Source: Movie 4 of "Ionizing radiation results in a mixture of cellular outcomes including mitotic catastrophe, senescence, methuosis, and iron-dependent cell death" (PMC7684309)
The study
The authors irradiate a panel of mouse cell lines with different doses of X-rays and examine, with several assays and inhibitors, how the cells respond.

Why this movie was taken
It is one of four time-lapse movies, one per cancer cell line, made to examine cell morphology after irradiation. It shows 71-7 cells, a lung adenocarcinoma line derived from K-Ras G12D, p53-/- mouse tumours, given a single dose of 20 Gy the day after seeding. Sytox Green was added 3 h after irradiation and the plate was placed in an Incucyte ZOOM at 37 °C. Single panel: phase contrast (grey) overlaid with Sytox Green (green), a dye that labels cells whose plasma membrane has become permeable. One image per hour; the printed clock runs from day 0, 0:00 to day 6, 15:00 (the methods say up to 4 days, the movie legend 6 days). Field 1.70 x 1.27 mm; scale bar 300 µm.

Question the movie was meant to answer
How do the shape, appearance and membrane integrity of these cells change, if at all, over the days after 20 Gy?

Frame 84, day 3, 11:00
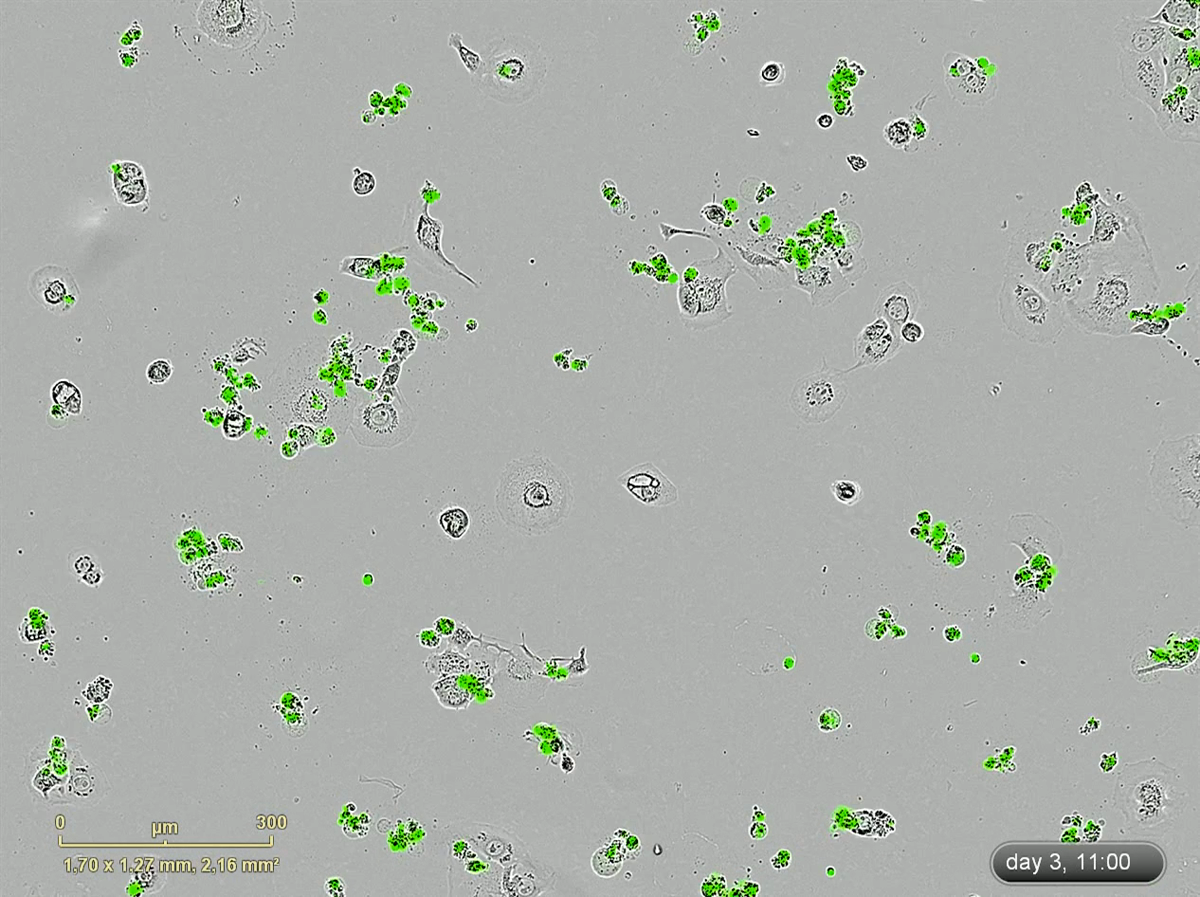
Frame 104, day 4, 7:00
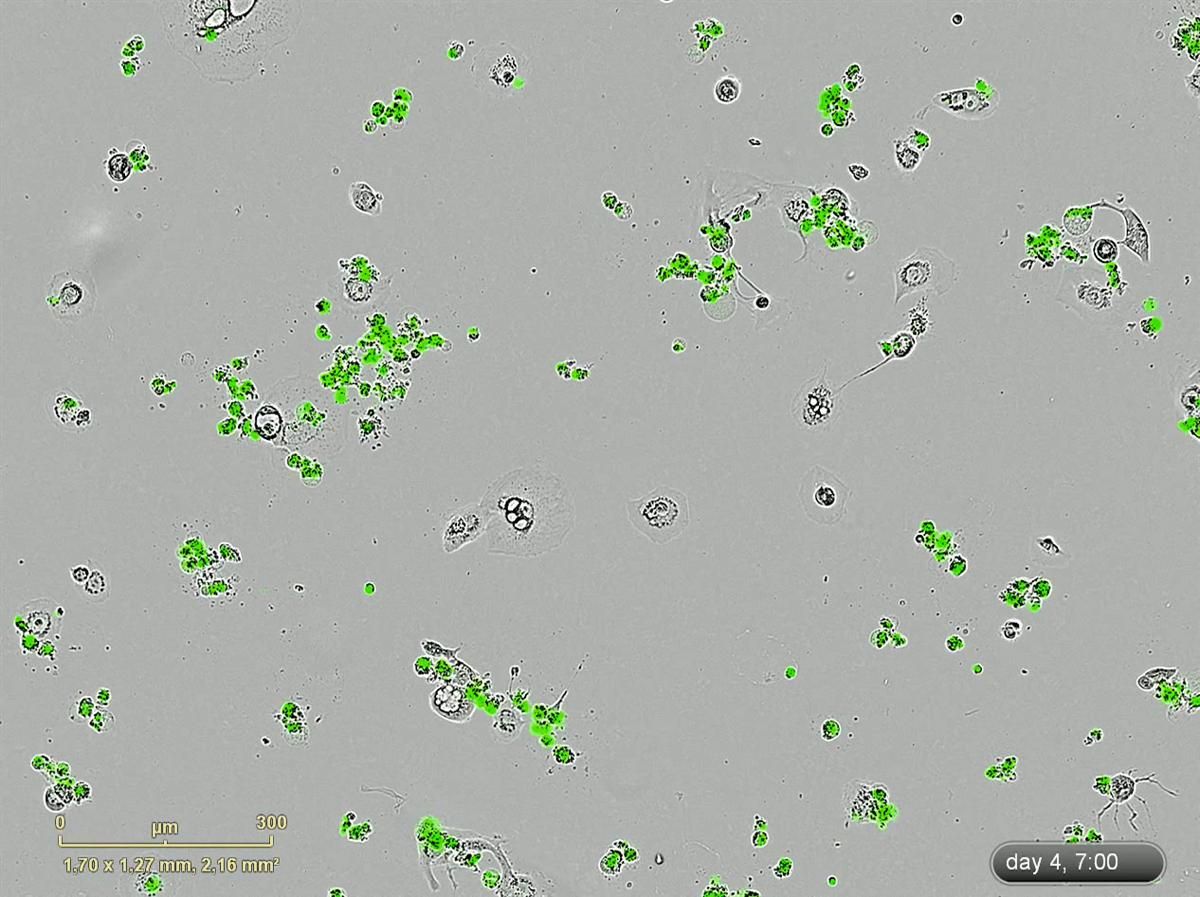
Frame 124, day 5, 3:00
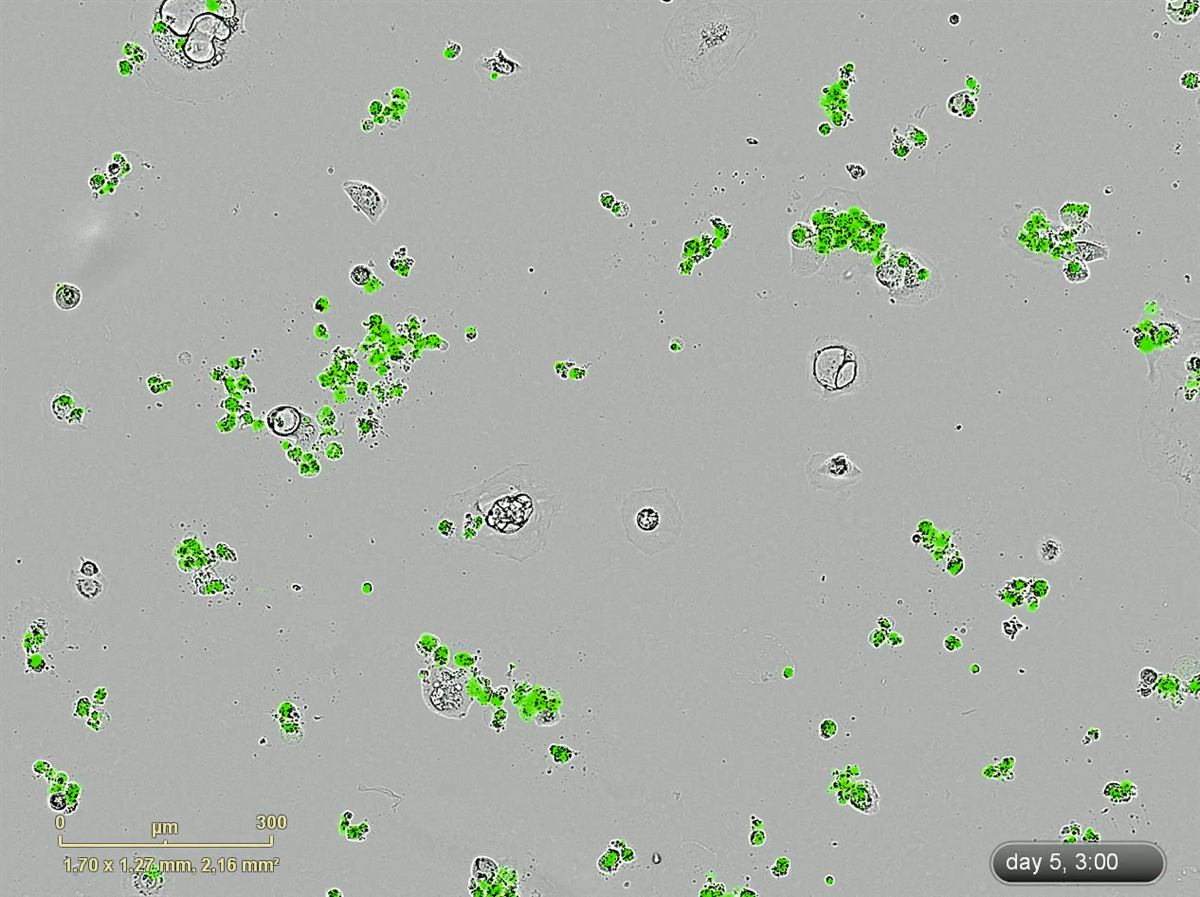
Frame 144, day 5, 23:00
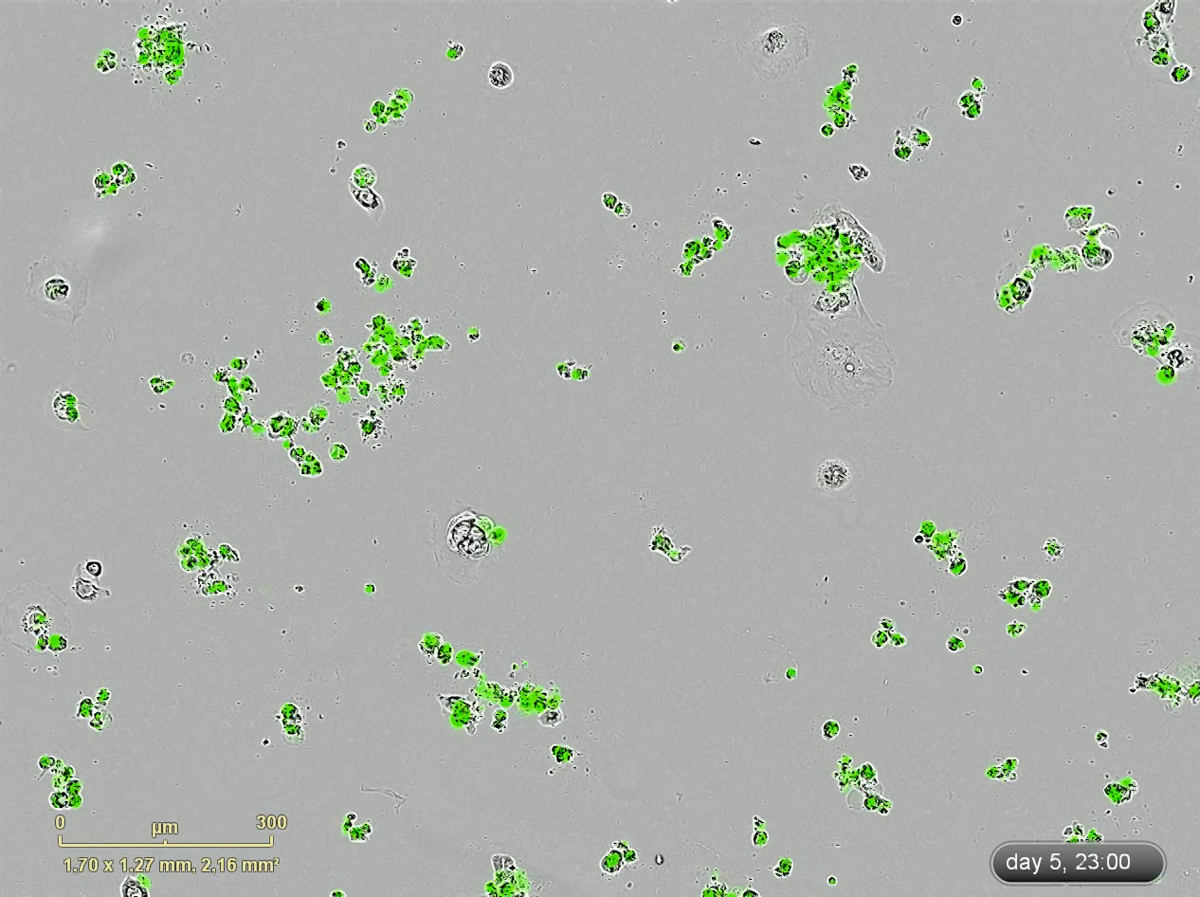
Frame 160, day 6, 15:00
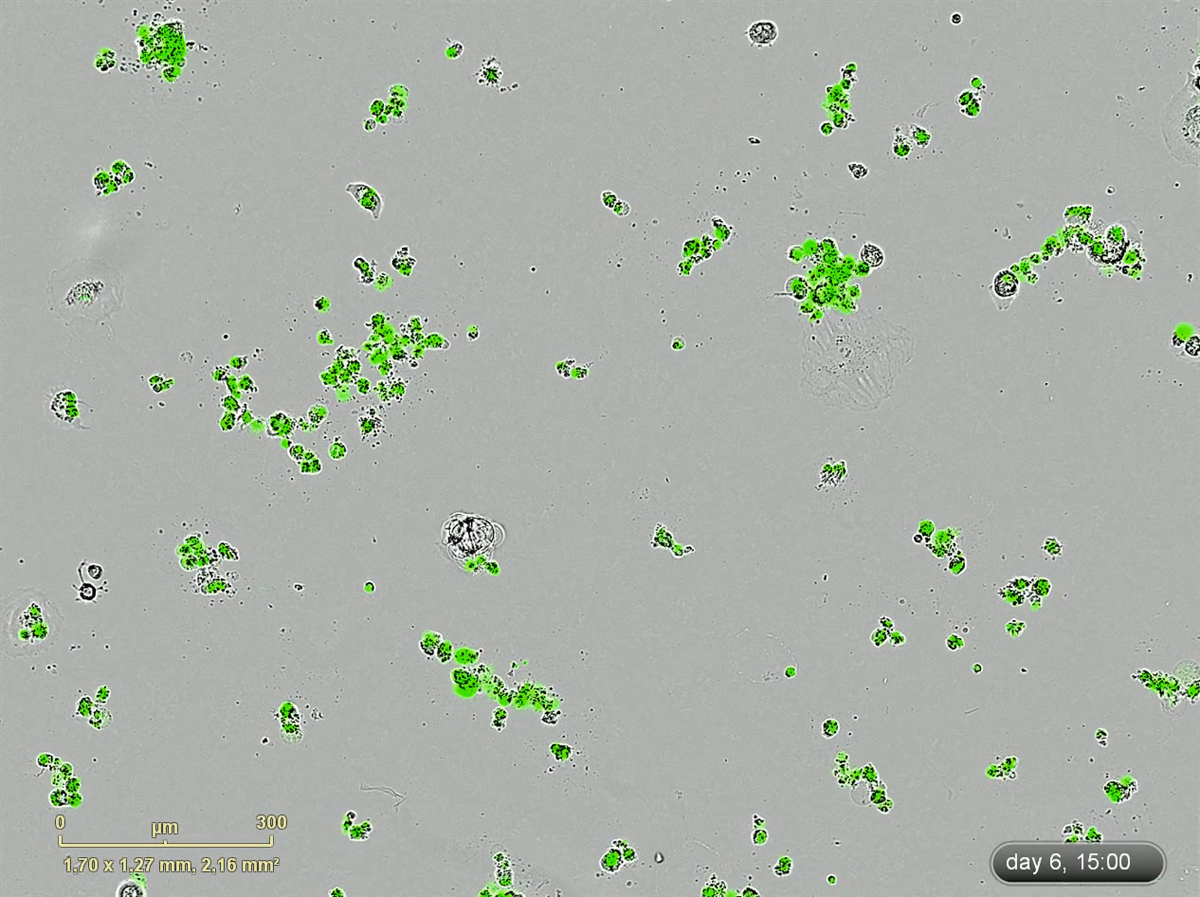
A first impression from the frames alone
Giant vacuoles build up stepwise, then vanish within an hour without Sytox uptake. Small vacuoles in one large, dye-excluding cell become two huge ones, the larger about 45 by 60 µm. They are present at day 5, 5:00 and gone at 6:00, leaving a small remnant, and the cell then flattens to about 150 µm. Enlargement implies fusion and swelling, because the number falls as the size rises. In other cells overactive Ras drives macropinosome vacuolation (methuosis), so a K-Ras G12D line is a plausible setting. Abrupt emptying with apparent survival would be an escape from that route. Discharge to the outside is inference: collapse, or a flat dead ghost lacking dye-binding DNA, could look similar.

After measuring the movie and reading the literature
A cell labelled dying empties and lives on
Five days after heavy irradiation, one cell bloated with giant fluid sacs (apparently the one the paper shows as an example of vacuole-type cell death) lost the sacs within an hour, spread out flat and still looked alive 33 hours later, when the movie ends.

What cannot be tested comes first: no fluid tracer, metabolic dye, unirradiated movie or imaging faster than hourly. Where the fluid went, where the vacuoles came from and whether radiation caused them stay open.

What is seen concerns one 71-7 cell, five days after 20 Gy. Small perinuclear vacuoles appear around frames 92-100. Summed lumen area climbs from 277 µm2 (frame 104) to 2119 µm2 (frame 126), and the lumina end as two. The automatic count is noisy on the way (3 to 8), so fusion rests mainly on hourly views. One hour later 54 µm2 remains. The cell spreads from about 86x103 µm to 139x127 µm by frame 130 (by hand). A nucleus, nucleoli and moving edges persist to frame 160, 33 hours on. Sytox stays at background, while the same measure detects a neighbour and a giant cell turning positive. No splice or focus change explains it.

It is a minority fate: 1 of 6 vacuolated 71-7 cells followed. Three clearly broke down and two were dying or uncertain. Three of these lost some vacuoles before declining, so losing vacuoles does not by itself rescue a cell. In MUCC one cell lost giant vacuoles, refilled and lost them again, but it was not followed to the end. CT26 gave no clear case and MCA205 none.

Discharge to the medium is my inference (about 60%). Against it stand small vesicles at frame 128 and slight regrowth of the remnant, and gradual losses elsewhere. Fragmentation remains possible (about 30%). Another giant cell broke down in the same hour, with a stage shift, so a shared trigger is not excluded.

The Ras argument came out against: the authors found no K-Ras codon 12 or 13 mutation in 71-7.

By eye, Fig. S6d shows this cell, near frame 122, as 'Methuosis'. The passages I read do not say that it emptied and lived. Fig. 7c counts vacuolated cells at 72 h only, which cannot separate reversible from lethal vacuolation. Figures 1-6, 8 and S1-S5 were not opened; their legends describe other assays or a model.

The nearest opened paper shows giant vacuoles in detached MCF-10A cells breaking up gradually on reattachment, with survival. Left as new is loss within an hour, with 33 hours of apparent survival, in one irradiated cell used as a methuosis example. This is a new case of a known kind and a caution about that example, not a rate.

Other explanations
(1) Fragmentation or resorption inside the cell: supported by small vesicles at f128, gradual loss in other cells and the published gradual breakup; against: no intermediate at hourly sampling. About 30%. (2) Rupture into the cytosol with survival: known for acinar vacuoles (abstract). About 5%. (3) Dead ghost without stainable DNA: a nucleus with nucleoli, moving edges and spreading argue against, but no metabolic test exists. Under 3%. (4) Extracellular blebs: lumina arise from perinuclear vacuoles inside the lamella. Under 3%. (5) Cell swap or splice: same place, continuous hourly views. Under 2%. (6) Shared disturbance as trigger: the upper-left giant also broke down at f126-127 and the stage shifted by about 10 px then; not excluded, though other vacuolated cells did not empty. It affects the trigger, not the outcome. (7) Emptied vacuole after engulfing a neighbour: none seen in views at 2-4 h spacing, f60-100. Under 5%.

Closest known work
Nearest, opened in passages: PMC11542918, giant unilocular vacuole by a macropinocytosis-like process in detached MCF-10A cells, reversible and pro-survival; same: giant vacuole lost with respreading and survival; differs: gradual breakup into smaller vacuoles, actin disruption, no irradiation. Left as new: loss within an hour in an irradiated cell used as a methuosis example. PMC7684309 (opened): same movie; fate not reported in passages read. PMC4329815 (opened passages): methuosis review; Ras-induced vacuoles suggested not to regurgitate contents. PMC6023832 (opened passages): acinar vacuoles fuse with the plasma membrane or rupture inward; other cell and stimulus. PMC10803372 (abstract only): drug vacuolation rapid and reversible. PMC7948989 (abstract only): macropinocytic vacuoles and senescent survival. PMC10669708 (abstract only): vacuoles in engulfing senescent cells.

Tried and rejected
Lamella outline leaked and was discarded. The vacuole detector misses and falsely reports many vacuoles, so it gave candidates, not rates. Six vacuolated 71-7 cells followed, not a random sample: (1) target, emptied and survived; (2) upper-left giant broke down at f127, extra dye at f131; (3) multivacuolated cell near x480,y540, green at f138-142 but debris adheres, fate ambiguous; (4) neighbour near x840,y480, vacuoles waxed and waned at f92-102, blebbed by f148, dye-positive f151-152; (5) cell near x660,y510, waxed and waned, fragmented by f140; (6) island cell near x440,y690, gradual loss f118-122, rounded by f126. Thus 5 of 6 did not empty and survive: 3 clearly broke down, 2 dying or uncertain. Loss of vacuoles came before decline in cells 4 to 6, which speaks against loss itself as a general rescue.

